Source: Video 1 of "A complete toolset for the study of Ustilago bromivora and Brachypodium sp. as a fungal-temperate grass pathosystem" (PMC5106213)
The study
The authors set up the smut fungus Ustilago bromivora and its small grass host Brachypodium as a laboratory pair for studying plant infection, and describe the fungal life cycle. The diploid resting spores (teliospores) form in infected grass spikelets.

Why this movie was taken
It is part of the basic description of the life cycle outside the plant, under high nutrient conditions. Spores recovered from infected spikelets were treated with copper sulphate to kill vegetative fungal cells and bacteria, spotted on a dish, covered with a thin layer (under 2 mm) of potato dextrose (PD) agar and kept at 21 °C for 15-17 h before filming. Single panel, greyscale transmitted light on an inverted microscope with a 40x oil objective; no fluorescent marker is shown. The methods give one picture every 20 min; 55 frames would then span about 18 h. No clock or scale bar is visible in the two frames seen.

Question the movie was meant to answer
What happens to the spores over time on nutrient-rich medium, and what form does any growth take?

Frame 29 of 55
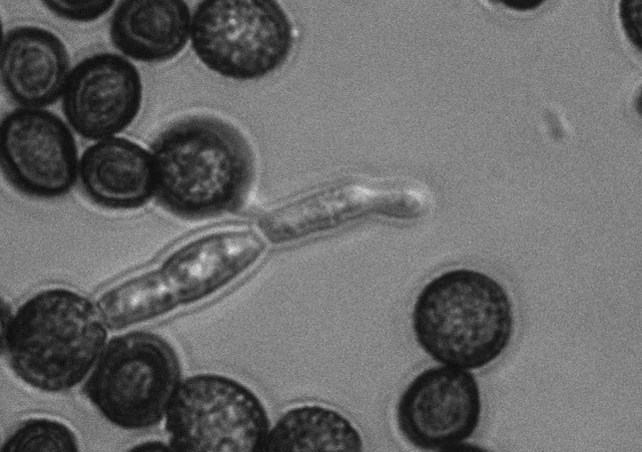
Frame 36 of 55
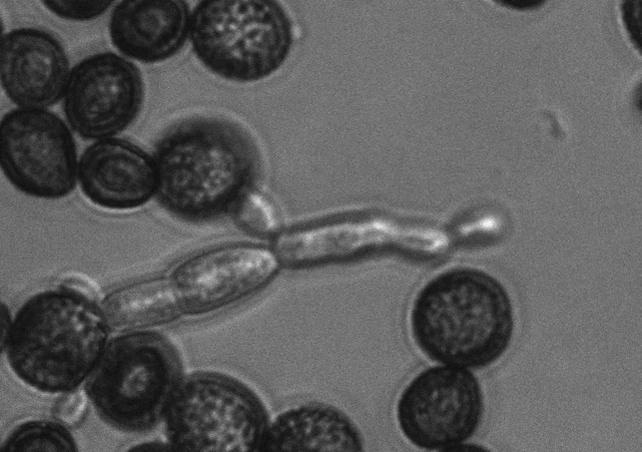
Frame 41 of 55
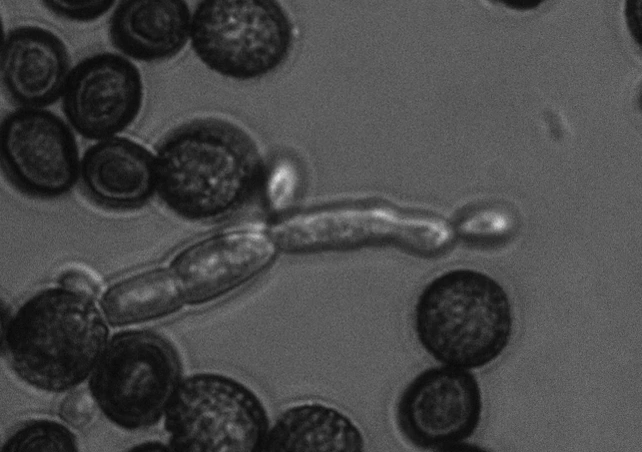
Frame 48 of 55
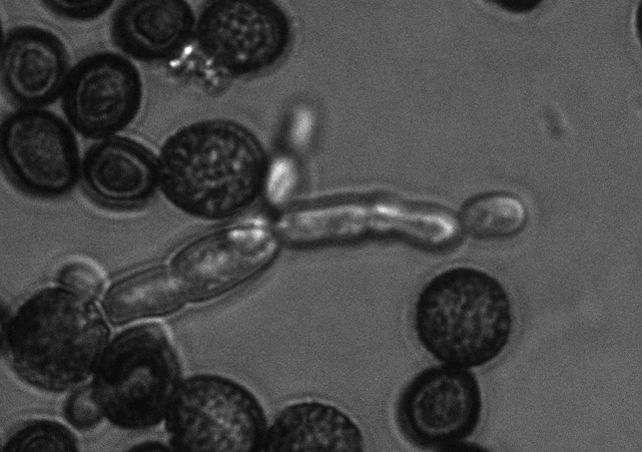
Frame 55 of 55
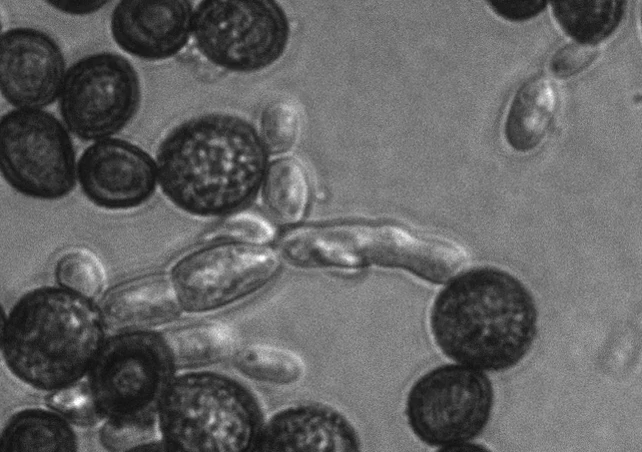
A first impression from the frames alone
Separate cells of one promycelium seem to bud in two near-synchronous waves separated by hours of little growth. Seen: between frames 30 and 34 (about 80 min at 20 min per frame), new cells appear at the junction (by 31), beside the tube base (by 31), at the tip (by 33) and beyond the compact spore next to the parent (by 34). From about frame 34 to 45 these buds change little, and the main novelty is a small second junction bud at about 39. Then in frames 45-53 several restart: the junction bud has a daughter by 47, the tip bud has a daughter by 50, a slender basal cell appears by 50, and the second junction bud swells by 53. Each first-generation bud therefore waits about 5-6 h before its first visible daughter, which then nears full size within one or two intervals. Inference: cells already divided by septa may keep a shared clock from meiosis, for example synchronous nuclear cycles, or they may respond together to oxygen, temperature or released nutrients. Against this, only one germling is seen, there are few events, and focus can hide early buds.

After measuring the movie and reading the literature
Shared budding clock not shown in smut germling
One germinating smut spore makes several buds within about two hours, but at least one bud grows steadily through the supposed pause, and the only two clear daughter cells appear after 5-6 hours, about the doubling time the authors already report, so a shared clock is not shown.

The decisive test, timing in many germlings with z-stacks and labelled nuclei, cannot be run here. There is one germling and only two clear daughter cells, so a shared clock can be neither shown nor ruled out.

A spore of Ustilago bromivora germinates into a short tube, the promycelium, whose haploid cells bud off yeast-like sporidia. The first reader saw two waves of budding with hours of near standstill between.

The first burst is real. Buds at all four named sites become visible between frames 29 and 34, though the junction bud is already a blur at 29-30 and the tip bud could be hidden at 31-32. A fifth bud starts at 39-40, inside the supposed pause.

The standstill is not general. The tube-base bud, the best measured, advances about one pixel a frame net of its controls both during frames 34-45 and after them. The tip bud probably grows too, but defocus inflates its apparent size and the corrected evidence is weak. The junction bud goes the other way: its bright core stays 41-46 pixels long over those frames and lengthens to about 70 by 53. That fits a pause and restart, but this bud swings and tilts out of focus, so it may be projection. The lower bud could be judged only by eye.

The second wave reduces to two events: a daughter on the junction bud at 46 and one on the tip bud at 50. The other two early buds show none by 55. The slender basal cell appears at the edge of a neighbouring spore whose outline is changing, and may be a second germling. The second junction bud was not new at 53.

The two daughters follow their mothers by 15 to 17 frames, 5.0 to 5.7 hours. The paper gives a sporidial doubling time of 5 3/4 hours at 21 C, 17 frames. The length of the wait is therefore ordinary for this slow-growing smut; that it is the same cycle is inferred. Independent buds born close together would give early daughters about this close (simulation with assumed 20% variation), although that model also expects daughters on the other two buds.

Video 2 is not a fair test, since its cells mate. Figures 1, its supplement, 2 and 3 do not show timing within a germling, and the searches returned nothing closer.

One loose end is unequal fate. The two buds without daughters could be the failing MAT-2 products drawn in Figure 3C, but one of them grows to the end and neither was genotyped, so this remains a guess.

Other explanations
1. Shared internal clock after meiosis. For: four onsets within about 5 frames; junction-bud pause and restart. Against: tube-base bud never pauses, fifth onset at 39, only two attributable daughters. Four random phases of a 17.25-frame cycle fall within 5 frames about 10% of the time, and a common developmental stage gives the same clustering. About 0.06.
2. Common external trigger (temperature, oxygen, disturbance). For: the promycelium swings and focus changes at 30-31; bright debris appears at 46. Against: daughters at 46 and 50 are not simultaneous; tube-base growth is steady. No temperature log, so untested. About 0.05.
3. Focus and tilt alone make the waves. For: junction bud seen as haze at 29-30, tip hidden at 31-32, junction core length changes with swing. Against: tip daughter is plainly absent at 49 and present at 50; tube-base onset at 31 is in fair focus. Contributes; as sole cause about 0.05.
4. Mixed germlings: the slender basal cell, possibly the lower bud, may come from the compact neighbour. Unresolved and compatible with the best explanation; it removes events from the count. About 0.04 as the main cause.

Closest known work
PMC5106213 (opened): nearest; same movie and fungus. Same: a 5 3/4 h doubling time matches the 5.0-5.7 h wait. Differs: a liquid-culture population value, no single-germling timing. Left as new: two delay readings and one growth curve from one germling, too few to be a finding. PMC7559581 (opened at germination passages): U. hordei teliospores give sporidia by 24 h on barley; no bud timing. PMC2895642 (opened at cell-cycle passages): U. maydis has pronounced polar growth in G2, so growth tied to cell-cycle stage is expected in smuts; not promycelia. PMC3653895 (title and abstract only): mitosis in Cryptococcus basidia; different structure. Searches 13, 14, 17, 18, 19 and 22 returned no paper evidently timing buds across one smut promycelium.

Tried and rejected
Tip-bud outlines at three thresholds followed the halo, so a parent-width control was added. The lower-bud ray measure locked on to another spore and is reported only by eye. The first flank control for the tube-base bud failed after frame 37 and was replaced by fixed and parent rims. Junction-bud core measured on review: it went against continuous growth and is reported. Repeated frames, drift and brightness steps checked as causes: none explains the waves. The slender basal cell was rejected as a second-wave event because its parent is unknown. My earlier general wording that the measurable buds keep growing was withdrawn.

